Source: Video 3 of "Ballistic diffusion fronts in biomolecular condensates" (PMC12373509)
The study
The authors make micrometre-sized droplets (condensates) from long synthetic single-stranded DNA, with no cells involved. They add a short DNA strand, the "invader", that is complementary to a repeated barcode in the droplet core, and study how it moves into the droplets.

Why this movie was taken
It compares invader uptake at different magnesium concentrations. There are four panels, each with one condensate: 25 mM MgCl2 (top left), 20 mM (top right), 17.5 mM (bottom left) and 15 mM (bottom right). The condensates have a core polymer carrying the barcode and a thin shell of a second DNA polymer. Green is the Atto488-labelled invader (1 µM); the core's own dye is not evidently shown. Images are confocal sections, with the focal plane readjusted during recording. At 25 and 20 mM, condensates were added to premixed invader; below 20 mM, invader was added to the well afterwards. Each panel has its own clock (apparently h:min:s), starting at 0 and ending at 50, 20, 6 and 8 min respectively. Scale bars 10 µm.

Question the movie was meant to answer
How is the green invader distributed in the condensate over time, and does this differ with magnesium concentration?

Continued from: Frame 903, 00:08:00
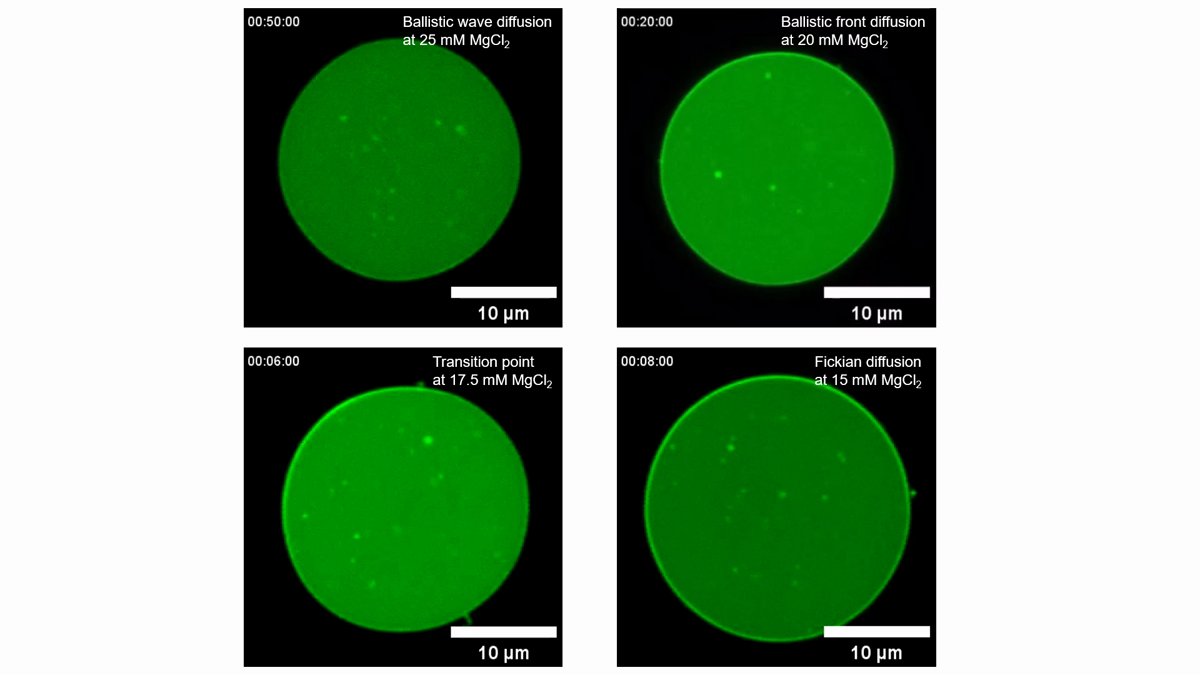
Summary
These droplets are Mg²⁺-held networks of long single-stranded DNA, whose core barcodes capture invader by base pairing. Invader must both penetrate the network and hybridize, so its distribution reflects the balance between the two.

At 25 mM, invader already fills an outer 3.5 µm at clock zero. It then advances as a sharp wave, most concentrated at the boundary with the empty core, which shrinks to about 9 µm by 30:00 and is gone by 42:40. At 20 mM, a surface gradient becomes a flat plateau with a distinct front but almost no peak, and the core fills by 11:30. At 17.5 mM, a broader front closes by 5:30. At 15 mM, invader fades gradually toward an already labelled centre and is even by 4:10.

All four droplets end almost uniformly filled, probably with barcodes near saturation, and widen as invader enters. Lower Mg²⁺ probably loosens the network, so strands penetrate farther before capture; in closely related droplets, high Mg²⁺ arrests the core [PMC12423304].

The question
Invader distribution differs with Mg²⁺. It forms a peaked wave around an empty core at 25 mM (0:00–40:00), a flat-topped front at 20 mM (about 6:00–10:10), a blurred front over a weakly labelled core at 17.5 mM (2:30–4:30), and a broad gradient without a sharp front at 15 mM (2:20–3:10).

The movie answers clearly for these four droplets, but only partly for Mg²⁺ in general: each condition has one droplet, invader delivery differs, and focus was readjusted. It does not establish the mechanism. A steady or accelerating front in a sphere need not be ballistic, a falling core-volume rate need not mean diffusion-limited supply, and "Fickian" at 15 mM still appears to include capture.

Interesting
First, the droplets swell during uptake, by about 25% in diameter at 20 mM, 18% at 17.5 mM and 16% at 15 mM; the 7% at 25 mM misses the beginning. In a companion recording, a shell-labelled droplet widens by more than 60% while its empty core shrinks, which refocusing alone would hardly produce. Hybridization may stiffen and loosen the network, opening a path for later strands. I am confident of swelling, less of its cause; a non-complementary invader would test it.

Second, the 25 mM peak probably marks barcodes that have bound invader before their network has swollen. In a companion recording with a labelled core polymer, the polymer signal falls to roughly a tenth across the front, and the invader peak lies on that slope. Quenching of the polymer dye could contribute. A membraneless droplet also forms an advancing front, so the shell is not required. My confidence is moderate; imaging a labelled core polymer at all four Mg²⁺ levels would test whether slow swelling makes the peak.

Third, a bright rim persists at 20, 17.5 and 15 mM but is barely evident at 25 mM, and the 17.5 mM droplet fills about 1.5 µm less deeply beneath its brightest rim, with a weaker offset in the same sense at 20 mM. The shell may hold invader and slow entry locally. The pattern is clear, the cause uncertain. Two-colour imaging of the shell and photobleaching of the rim could test this.

